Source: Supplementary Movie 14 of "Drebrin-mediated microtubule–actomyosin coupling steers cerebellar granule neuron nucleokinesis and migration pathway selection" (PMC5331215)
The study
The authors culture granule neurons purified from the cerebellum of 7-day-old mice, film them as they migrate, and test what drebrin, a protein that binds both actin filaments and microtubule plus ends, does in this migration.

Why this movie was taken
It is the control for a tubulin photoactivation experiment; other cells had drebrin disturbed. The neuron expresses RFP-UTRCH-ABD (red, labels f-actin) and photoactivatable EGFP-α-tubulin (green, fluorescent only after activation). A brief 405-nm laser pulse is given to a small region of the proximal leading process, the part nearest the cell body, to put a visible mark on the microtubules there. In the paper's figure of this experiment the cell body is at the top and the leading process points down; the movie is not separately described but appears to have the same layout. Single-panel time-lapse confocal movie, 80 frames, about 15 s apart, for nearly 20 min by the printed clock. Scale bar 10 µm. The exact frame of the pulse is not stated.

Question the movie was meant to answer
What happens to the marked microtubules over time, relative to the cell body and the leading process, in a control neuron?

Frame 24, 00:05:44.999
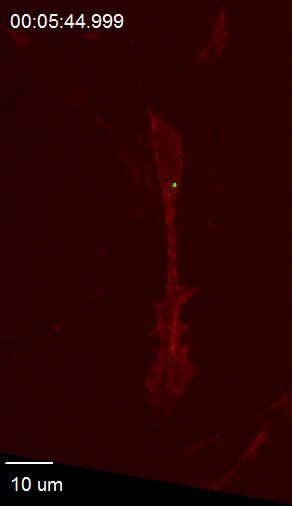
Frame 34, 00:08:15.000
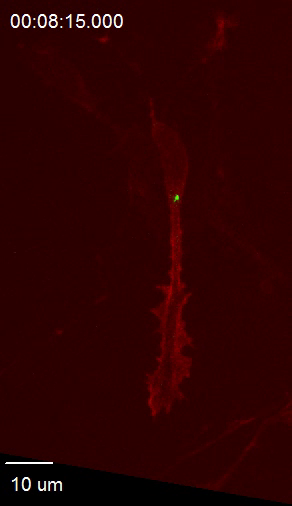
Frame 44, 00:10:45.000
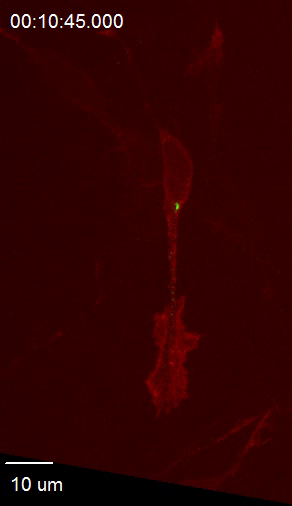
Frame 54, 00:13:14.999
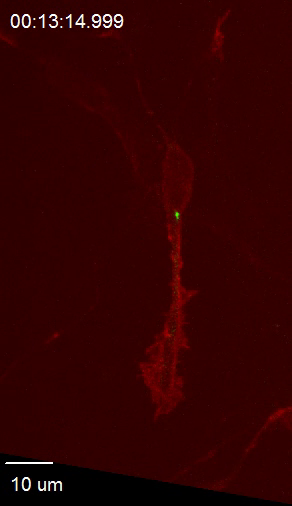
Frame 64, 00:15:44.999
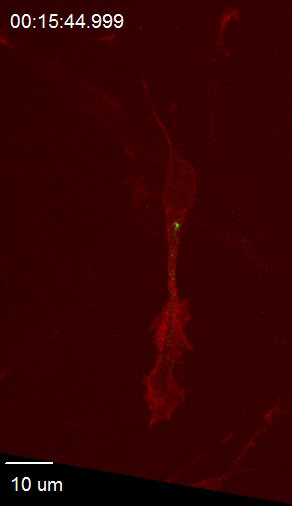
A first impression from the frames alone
Microtubules repeatedly advance ahead of a nearly resting cell body, which then catches up. The gap between mark and cell body opens from 5:45 to 8:15, partly closes by 12:15, holds until about 15:45, and opens again after 17:30. A changing gap cannot come from field drift. The two-stroke movement of centrosome and nucleus is known in these neurons; that the polymer itself follows the same alternation is inference here. Two leads in one cell is a small sample.

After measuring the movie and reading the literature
Microtubule patch twice pulls ahead of cell body
In one migrating neuron, a lit-up patch of microtubules stayed still while the cell body surged towards it, then moved forward and twice pulled ahead of the cell body; no genuine catch-up after either of those two leads could be shown.

The part of the reader's claim that matters most, a lead followed by catch-up, repeated, does not hold: a catch-up after a lead is supported in 0 of 2 leads. After the first, template trackers on the whole soma, its rear half and its core show no net closing beyond noise over 8.25-12.25 min. Only outline measures close, while the outline shortens from 15.7 to 12.7 um. The second lead is still open when the movie ends. The decisive tests, a labelled nucleus and centrosome in many control cells, cannot be run here; this is one cell.

The leads themselves are real: 2 of 2 by 5 of 5 soma measures. At 5-8.25 min the mark moves 3.3 um and the soma 0.7-2.0; at 17-19.75 min the mark moves 2.8 um and the soma -0.1 to 0.5. Both ends of the mark advance, so fading of one end is not the cause, and the template tracker recovers imposed shifts.

The clearest catch-up comes before the reader's window. At 2-5 min the mark does not move while the soma surges 4.9-5.6 um by templates and 6.7 um by its rear. The centroid's 8.6 um is inflated when soma and dilation merge in outline. This is one event.

Two of my earlier readings fell in the last check. I had assigned the later rhythm to the soma because centroid-based gap changes tracked the soma (0.89) and not the mark (0.05). With the body core the figures are 0.45 and 0.65, so the split depends on the measure. And after 5 min soma and mark velocities are weakly positively related (r +0.10 to +0.39), against strict alternation; the negative whole-record value (-0.52 to -0.61) comes with the first surge.

In the EB3M movie the mark retreats towards a nearly still soma, as the authors report. Control Movie 10 shows centrosome leads with nuclear catch-up, but a centrosome is not this polymer mark.

Fig. 6c shows this very cell and Fig. 6b only net advance; the legend likens the mark to the centrosome in two-stroke motility. I found no gap over time. The nearest paper, PMC11310688, marked microtubules beside a labelled nucleus in the same cell type and reports often coupled advance; PMC4245908 measured soma-microtubule convergence in GnRH neurons. What remains is small: in one normal granule neuron the soma moved past a still mark once and the mark led twice. Two-stroke migration is the likeliest reading; the cause is untested.

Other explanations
1. Body shape. For: only outline measures close at 8.25-12.25. Against: all 5 measures give both openings and the 2-5 min surge. Cause of the closing: 0.8; of the openings: 0.1. A nuclear label is missing.
2. Largely coupled advance, with varying speed, after 5 min. For: positive velocity r +0.10 to +0.39, soma-mark residual r +0.16 to +0.43, and PMC11310688. Against: second lead, soma nearly still while mark moves 2.8 um. 0.3 for 5-17 min.
3. Steady mark, stepping soma. Centroid gives gap-soma 0.89, gap-mark 0.05, but body-core template gives 0.45 and 0.65. The attribution depends on the measure; not kept.
4. Mark fading or splitting. Mark lengthens and looks two-part late, but all edges advance. 0.1.
5. Mark is at the centrosome. No centrosome label; starts about 15 um ahead of the soma centroid. 0.2.
6. Field drift. Background patches are live and disagree; drift cannot change a gap. 0.02.
7. Fixed lag. The best positive lag, +3.5 min, r 0.73-0.83, used the shape-affected centroid and one 15 min trace; not kept.

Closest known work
PMC11310688 (opened), nearest: same cell type, photoconverted mEos2-DCX microtubule segment plus labelled nucleus; wild-type nucleus and microtubules often advance together, and in Nesprin-2 mutants microtubules leave the nucleus behind. Left as new: a surge past a still mark and two leads in a normal cell, n=1.
PMC4245908 (opened): GnRH neurons, 65 two-minute frames from 12 neurons; microtubule translocation correlates with soma speed (r 0.68), and the soma frequently advances faster than the microtubules. So gap change itself is known; cell type differs and no leads-then-surge cycle in the passages read.
PMC4289176 (opened): Golgi and cilium two-stroke in these neurons; organelles, not polymer.
PMC3728923 (opened): review of centrosome-nucleus steps and overtaking.
PMC5544698 not opened (search hit): bulk microtubule advance in neurites. Rao et al. 2016 (PMC4862329) not opened, seen as a citation.

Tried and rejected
Withdrawn after a check: 'the rhythm belongs to the soma while the mark is steady' (centroid only), and 'about 9 um surge' (outline inflated). Disk-opening centroid: leaked into process and neighbour. Background drift: live neighbours. Nuclear front from the f-actin profile: fails near 9.5-10.5 min. Lag: one short trace. Movie 12 tracking: scale bar not read. EB3M check: gap falls from about 20 to 10.9 um, frame noise 0.24 um, scale assumed equal because the bar reading failed. Not possible here: more control cells, nuclear or centrosome label in this cell, dynein or myosin II inhibition.

